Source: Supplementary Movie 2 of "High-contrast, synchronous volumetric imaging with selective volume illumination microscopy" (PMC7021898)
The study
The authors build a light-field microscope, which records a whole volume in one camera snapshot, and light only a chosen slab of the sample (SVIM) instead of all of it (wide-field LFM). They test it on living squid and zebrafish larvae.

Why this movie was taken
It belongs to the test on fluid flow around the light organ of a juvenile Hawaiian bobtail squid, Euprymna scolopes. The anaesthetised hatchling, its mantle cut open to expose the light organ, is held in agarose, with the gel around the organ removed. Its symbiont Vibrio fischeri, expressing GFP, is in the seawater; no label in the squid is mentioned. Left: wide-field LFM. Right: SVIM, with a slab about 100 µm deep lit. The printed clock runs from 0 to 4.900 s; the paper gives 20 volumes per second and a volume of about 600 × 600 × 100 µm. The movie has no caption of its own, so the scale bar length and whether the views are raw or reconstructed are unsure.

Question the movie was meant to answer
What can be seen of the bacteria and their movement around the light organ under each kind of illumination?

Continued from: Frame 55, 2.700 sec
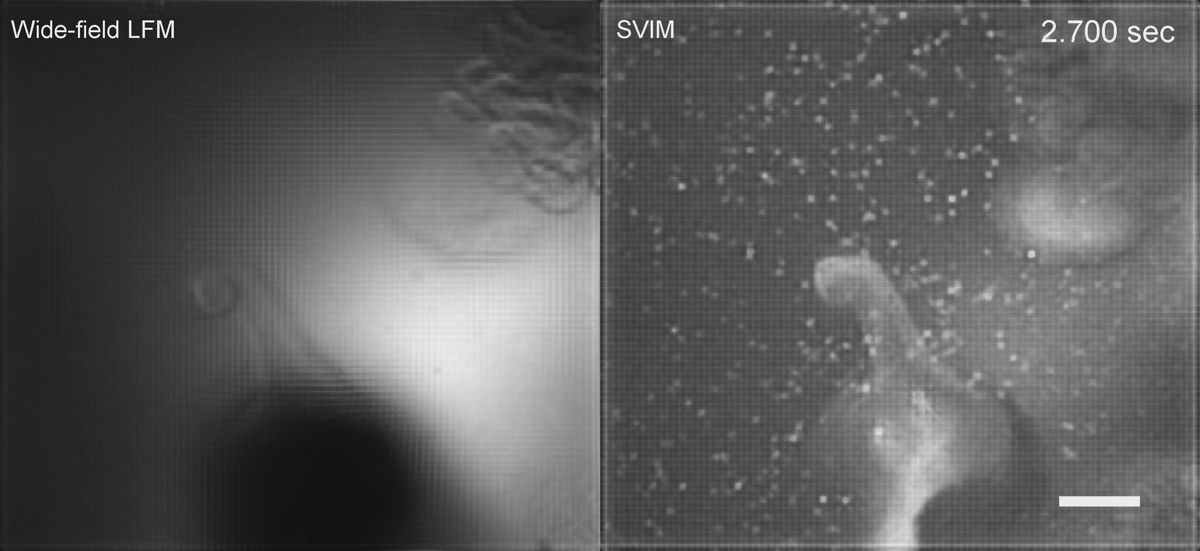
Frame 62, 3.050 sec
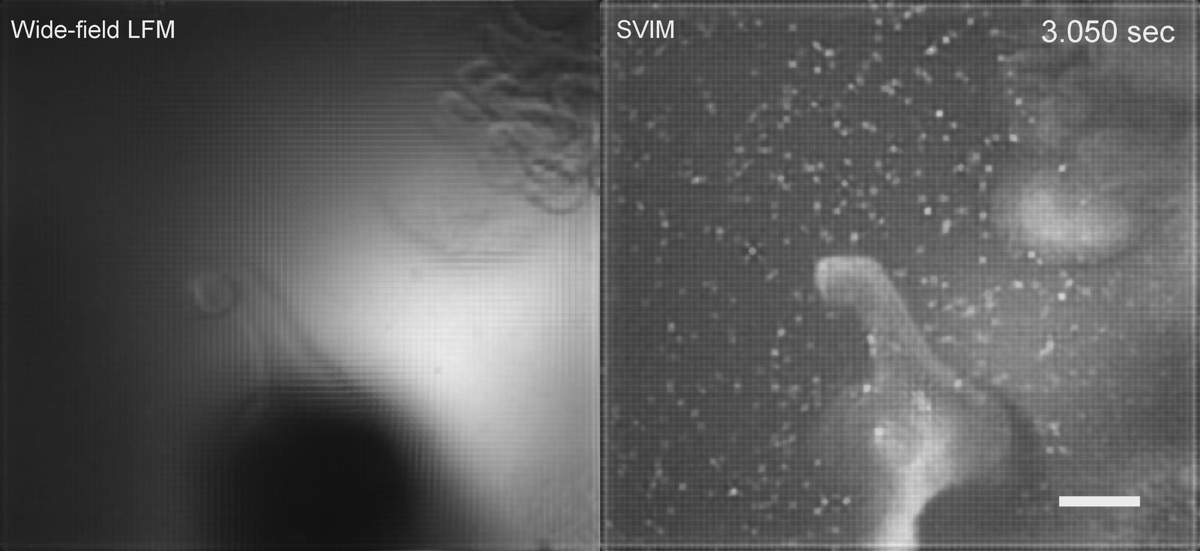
The current keeps carrying *V. fischeri* past the appendage instead of loading them onto it. The point that reached the shoulder stays about 0.05 s longer, then disappears from that spot as a small spur appears farther down the outer flank. The spur may be the same cell swept fast toward the base, or another arriving. By 2.9 s it too has gone, leaving a smooth epithelial outline, so the arrival did not become lasting attachment.

The streaks at the outer junction clear over about 0.2 s, and this time no comparable set replaces them. Supply therefore varies, probably with the patchy spread of cells in the water. Flow has not stopped: beyond the shoulder, a bright cell approaches steadily at roughly 40 µm/s, consistent with continued ciliary pumping.

The hollow's streaks also thin, while its edge points persist. The cell beside the distant tissue dims but holds its place throughout, now about 0.5 s, so it may be held there rather than merely lying in quiet water. The arm does not visibly shift.

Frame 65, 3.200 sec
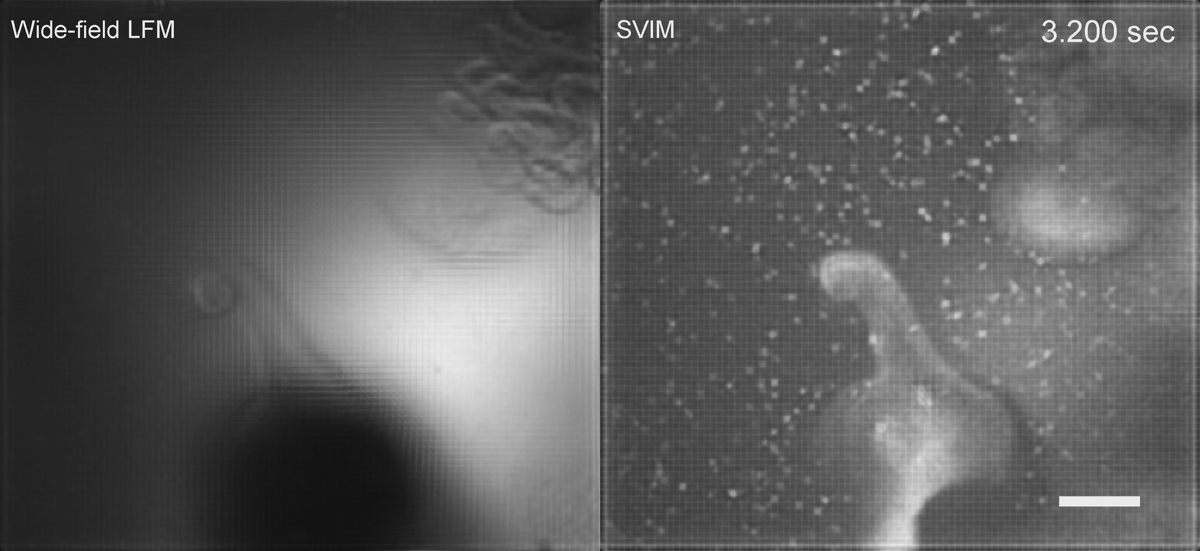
The appendage jerks again, and once more the current nearly stalls with it. At 3.1 s the tip recoils by 2-3 µm toward its hollow side; by 3.2 s it has swung about 8 µm back toward the convex side, with the base moving roughly half as far, and the flat-topped tip looks rounder. The distant tissue shifts with it by about 2 µm, again along the arm's length, so a pulse shared by several organs is likely. The pattern of recoil and throw matches the event near 1.0 s, which favours a recurring heartbeat or ventilatory twitch over an accident, though two events alone do not establish a rhythm.

*V. fischeri* on the outer flank slow from about 85 µm/s at 3.05 s to roughly 10-25 µm/s at 3.15-3.2 s, and cells beyond the shoulder almost stop, which explains the pause of one cell there after it advanced about 10 µm. The far eddy hardly changes. The twitch therefore interrupts the current near the epithelium instead of driving it. One faint point stays at the outer junction for 0.1 s, too briefly to show attachment.

Beside the distant tissue, the lingering cell dims as a neighbouring point brightens. It may be creeping through slow water, which weakens the suggestion that it is held.

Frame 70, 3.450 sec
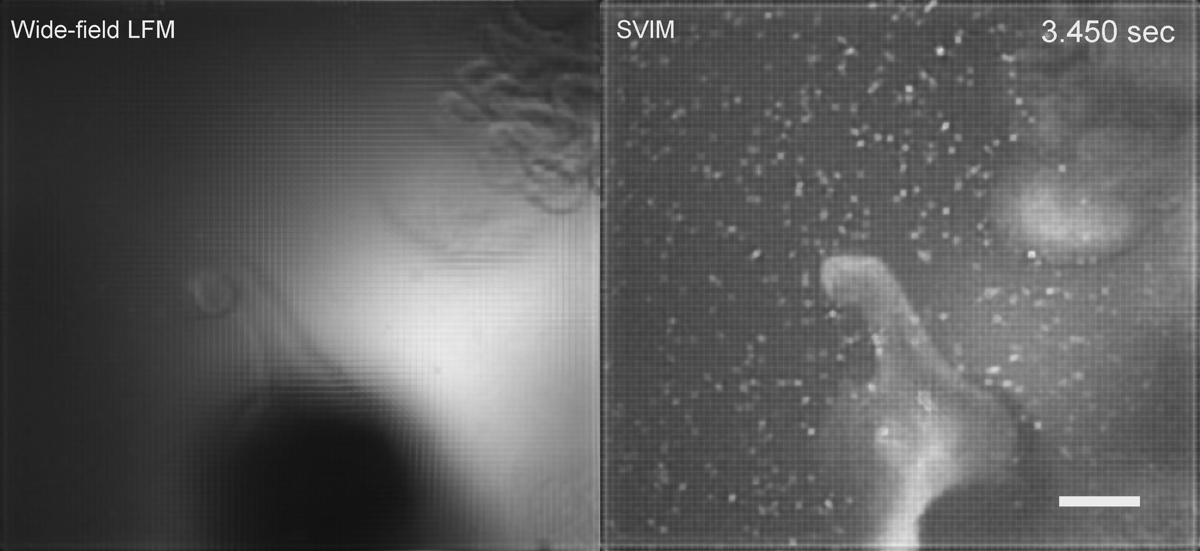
The appendage completes its swing and starts a slow return, and the current revives. By 3.25-3.3 s the tip shifts another 3-4 µm toward its convex side, to nearly 10 µm from rest, with a flatter top and a more hooked underside; over the next 0.15 s it eases back by about 3 µm. The base shifts roughly half as much and lags slightly. A brief pull followed by elastic recovery would do this. On the outer flank, *V. fischeri* are still slow at 3.25 s, at about 65 µm/s, but by 3.3-3.35 s they are back near 100 µm/s with the arm still displaced, so the pumping itself outlasts the twitch.

The hollow's edge point travels with the arm and brightens most near 3.3 s, so the movement may have brought it to a better depth, or a bacterium joined it. A new point under the curved tip appears at 3.25 s and remains to the end. It may be a *V. fischeri* cell lingering at the epithelium, or tissue tilted into view.

A cell near the shoulder seems to reach the outer outline, and new streaks slant toward the base. Beside the distant tissue, a point brightens after a roughly 10 µm step, favouring slow drift over capture.

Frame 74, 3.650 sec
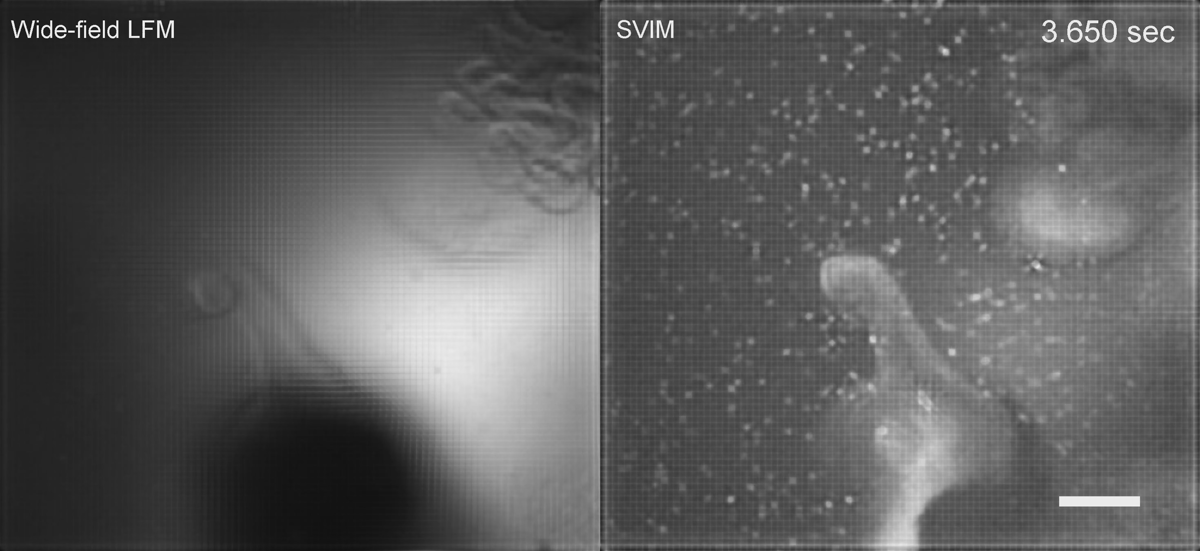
The current toward the epithelium is strong again after the twitch, and it is clearly layered. On the outer flank, one bright *V. fischeri* cell heading for the arm slides steadily at about 140 µm/s, while another farther up the same side covers only about 50 µm/s. The twitch cannot explain this difference: the arm is merely easing back, by less than 2 µm over 0.2 s, while the flow continues. Local ciliary pumping fits best, though the cilia remain unseen and the cells' depths may differ.

Bacteria reaching the outer outline still do not stay. The spots along it change from one moment to the next, and the junction streaks mostly clear by the end. Cells also come and go in the hollow within about 0.1 s, whereas its edge point stays with the arm. The point under the curved tip keeps its place but dims, so lingering cell and tissue both remain possible.

Beside the distant tissue, the bright point fades and a star-shaped one appears about 10 µm away, possibly the same cell at another depth, its shape probably a reconstruction artefact.

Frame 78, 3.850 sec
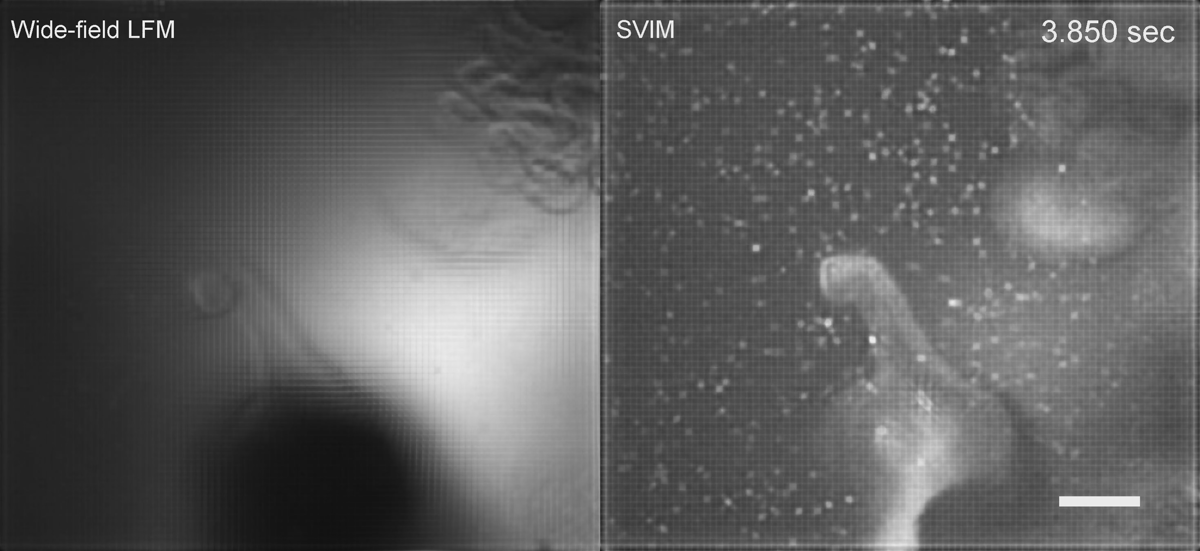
The inflow now carries one *V. fischeri* cell across the outer edge of the appendage. A bright cell beside the lower arm, perhaps one that had been creeping along close to the epithelium, covers about 30 µm in 0.2 s and ends overlapping the arm, still bright. The fast cell of the last interval is still outside the arm, and with several cells close together their paths cannot be told apart with certainty. The crossing cell slows toward the end but does not stop, so this is transport past or over the epithelium, not capture. Ciliary currents may carry water from the outer flank across the arm toward the hollow; one cell of unknown depth only hints at that link. Farther up the flank, a bright streak also closes in, more slowly.

Under the curved tip, a point flares over 0.1 s, then dims and shifts 2–4 µm while the arm moves by less than 1 µm. That favours a bacterium changing depth or lingering near the epithelium over tissue tilting into view. The hollow's edge point brightens without moving, so attachment remains possible.

Beside the distant tissue, the star-shaped point fades, probably leaving focus. No aggregate forms.

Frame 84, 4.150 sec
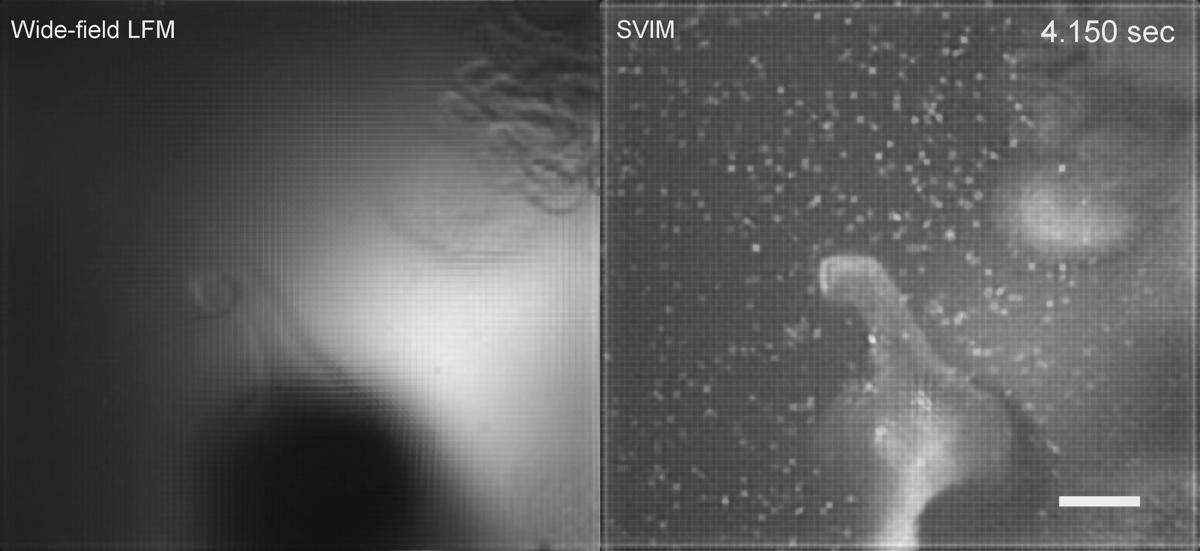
The current now shows its outflow side clearly: the *V. fischeri* cell that seemed to linger under the curved tip turns out to have been free. Its bright point dims by 3.9 s as a row of cells appears in the hollow, which draws into a streak leading away from the arm at about 4.0 s, then loosens into a faint patch. The arm holds still throughout, so tissue movement does not drive this, and ciliary pumping remains the likely cause. The hollow's edge point neither moves nor fades, so it is tissue or an attached cell.

On the outer flank, the bright cell nears the arm, then is lost among others. A band of short streaks forms behind it, edging toward the epithelium by perhaps 20 µm in 0.15 s without piling up. The cell that overlapped the lower arm vanishes within 0.05 s; it is not seen reaching the hollow, so a link between inflow and outflow remains unproven.

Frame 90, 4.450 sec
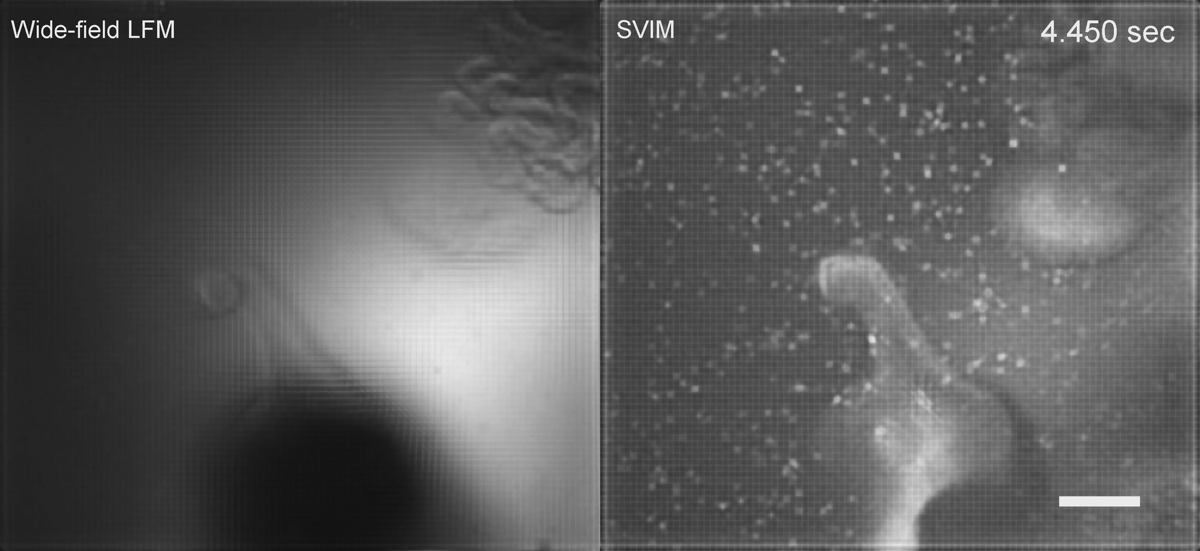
The flow delivers another batch of *V. fischeri* to the appendage's outer side, and again none visibly stay. By 4.2 s the band of streaks reaches the upper arm, with longer streaks near the base. At 4.25-4.3 s cells line the outer outline; this stretch then thins, leaving brief points on the lower arm and short streaks at the junction. The longest streaks, about 25-35 µm, are probably neighbouring cells merged end to end and not single cells blurred by great speed, because cells followed along the same flank advance at only about 50-155 µm/s. Earlier work takes some 500 µm/s for the ciliary currents at this organ (PMC9632347); no cell here is followed at such a rate.

Only about 100 µm from the arm, a bright spot almost holds its place for 0.2 s while changing from a point to a ring or star, probably cells changing depth in slower water.

In the hollow, two bright cells appear near the base at 4.25 s and are gone 0.05-0.1 s later, while the edge point persists. The SVIM arm makes no clear movement, but in the separately recorded wide-field view the arm jerks about 6 µm toward its convex side at 4.35-4.45 s, so the twitching is not tied to SVIM illumination.

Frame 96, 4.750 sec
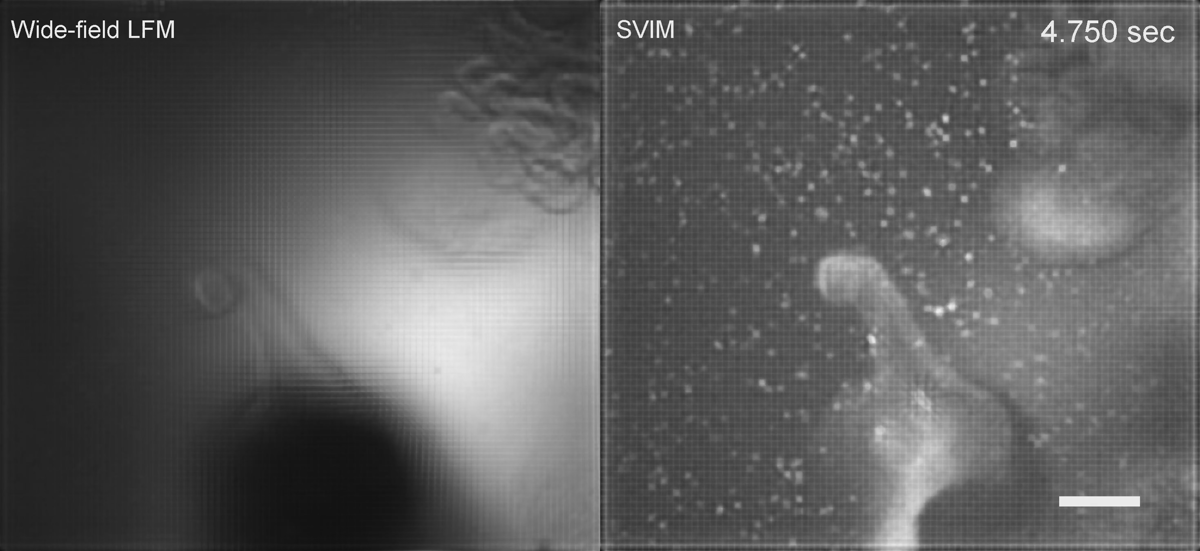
The inflow now sweeps up *V. fischeri* that had seemed to rest in slower water. The bright spot on the outer flank, which held its place in the last interval, travels about 40 µm toward the arm in 0.3 s, a fairly steady 130-140 µm/s, closing roughly half the gap. Its earlier pause was therefore not lasting stillness; the cells may have drifted into a faster layer or depth. Its change from star to oblique streak to bright pair fits neighbouring cells shifting in depth and is not evidence of clumping.

Closer to the base, streaks feed the outer junction until about 4.55 s, then clear, leaving a smooth epithelial outline. The arm moves no more than 2-3 µm, so tissue motion cannot explain the steady approach, and ciliary pumping still fits best. Farther beyond the tip, a small group barely shifts throughout. The hollow stays sparse, its edge point fixed, with no aggregate building around it.

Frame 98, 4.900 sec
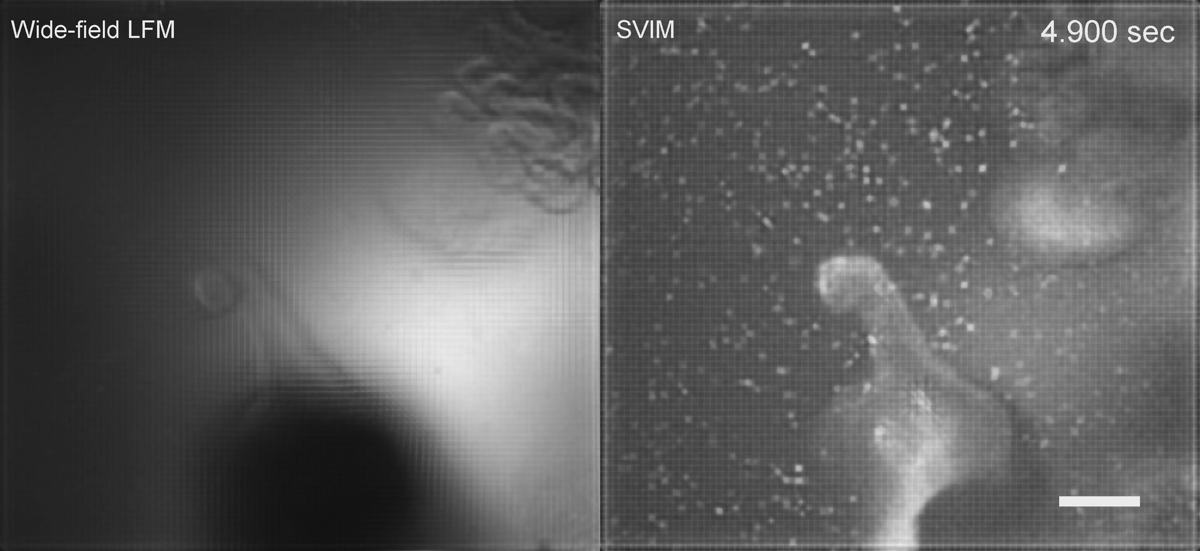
The current breaks up the bright *V. fischeri* pair on the outer flank, so these were neighbouring cells, not a lasting clump. By 4.8 s they spread into a crooked row, and by 4.9 s only separate points remain, about 10-30 µm farther toward the arm and base. Individual identities are lost, but different speeds or depths within the flow would scatter cells this way. Nearer the base, a point closes on the outer outline at perhaps 150 µm/s, while one beyond the shoulder creeps inward at about 50 µm/s.

In the hollow, a short oblique row of cells appears beside the fixed edge point, along the earlier outflow path. The arm's base stays still, although the tip's underside rounds and brightens in the last 0.1 s, perhaps a slight tilt. Ciliary pumping remains the best explanation for the flow.

Over 4.9 s, the SVIM view shows uneven transport around the appendage without visible aggregation: a current that runs nearly all the time and falters only during the two jerks of the arm. That does not rule out later colonization, since earlier studies describe gathering over much longer times. The wide-field view never reveals these bacteria.

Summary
The light organ's appendage sits in a nearly steady, uneven current that carries *V. fischeri* past its epithelium. Known from other work, long cilia on the appendages' outer regions beat in waves and raise vortices that bring bacteria to a sheltered zone of shorter cilia (PMC9632347). Here cilia are never resolved, so ciliary pumping is the likely driver, not an observed one. Bacteria come in along the outer flank and leave from the hollow under the curved tip, in the same direction on both sides of the arm, while a large eddy off the curved side of the tip returns water toward the shoulder. If the field is 600 µm wide, inflow rises from about 60 µm/s some 200 µm away to 110-120 µm/s beside the arm, and outflow falls from about 90 µm/s near the hollow to almost nothing about 190 µm out. The arm jerks at 0.9-1.05 and 3.1-3.25 s: a recoil of 2-3 µm, a fast swing that takes the tip 8-10 µm from rest, then a slow return. During each jerk the nearby flow drops to a quarter of its speed or less, then recovers by about 0.1 s after the swing's fastest part. Cells reaching the outline at 2.7 and 4.3 s do not visibly stay, and no aggregate forms by 4.9 s.

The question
The movie answers clearly for visibility and partly for movement. Under SVIM, individual bright points, each one cell or a few, stand out around the appendage in every frame (for example 0.000, 2.700 and 4.900 s). Successive frames reveal inflow, outflow, the eddy and quiet regions, as at 1.350, 3.650 and 4.450-4.750 s. Under wide-field illumination, faint tissue outlines appear, but no moving bacterium can be detected, because light from outside the slab probably buries them. Their absence there is not biological. The two views were not recorded together: the wide-field arm jerks at other times (0.1-0.2 and 4.35-4.45 s), so events in one cannot be matched to the other. This view does not give depth, so contact with epithelium, complete flow paths and swimming versus drifting remain unresolved.

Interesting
1. The arm's jerks recur, and each in this movie interrupts the current. A longer recording of the same scene (Supplementary Movie 1) shows eight in 15 s, 1.7-2.25 s apart, and nearby tissue shifts with them. Confidence is high for the rhythm and the two stalls, low for the source: heartbeat, ventilation or another muscle rhythm. The stall starts with the recoil, before most of the swing, so a body pulse, dragged water or brief ciliary arrest could cause it. Earlier work suggests that appendage movements and respiration disturb streamlines, so that the same water is less often reprocessed (PMC9632347). Imaging heart, mantle and cilia together, and deeper anaesthesia, would test this.

2. Inflow and outflow lie on opposite sides of one arm and run the same way, perhaps linked over its surface, so that water is renewed while bacteria are sampled. Confidence is high for the two streams and the eddy, low for the link. Tracking inert beads and non-motile bacteria in three dimensions, with cilia imaged and then arrested, would separate pumping from swimming.

3. A point on the hollow's edge moves with the arm while free cells pass. It may be an attached bacterium or autofluorescent tissue; confidence is low. Imaging before adding bacteria, with unlabelled bacteria, and with a mucus stain would distinguish them.

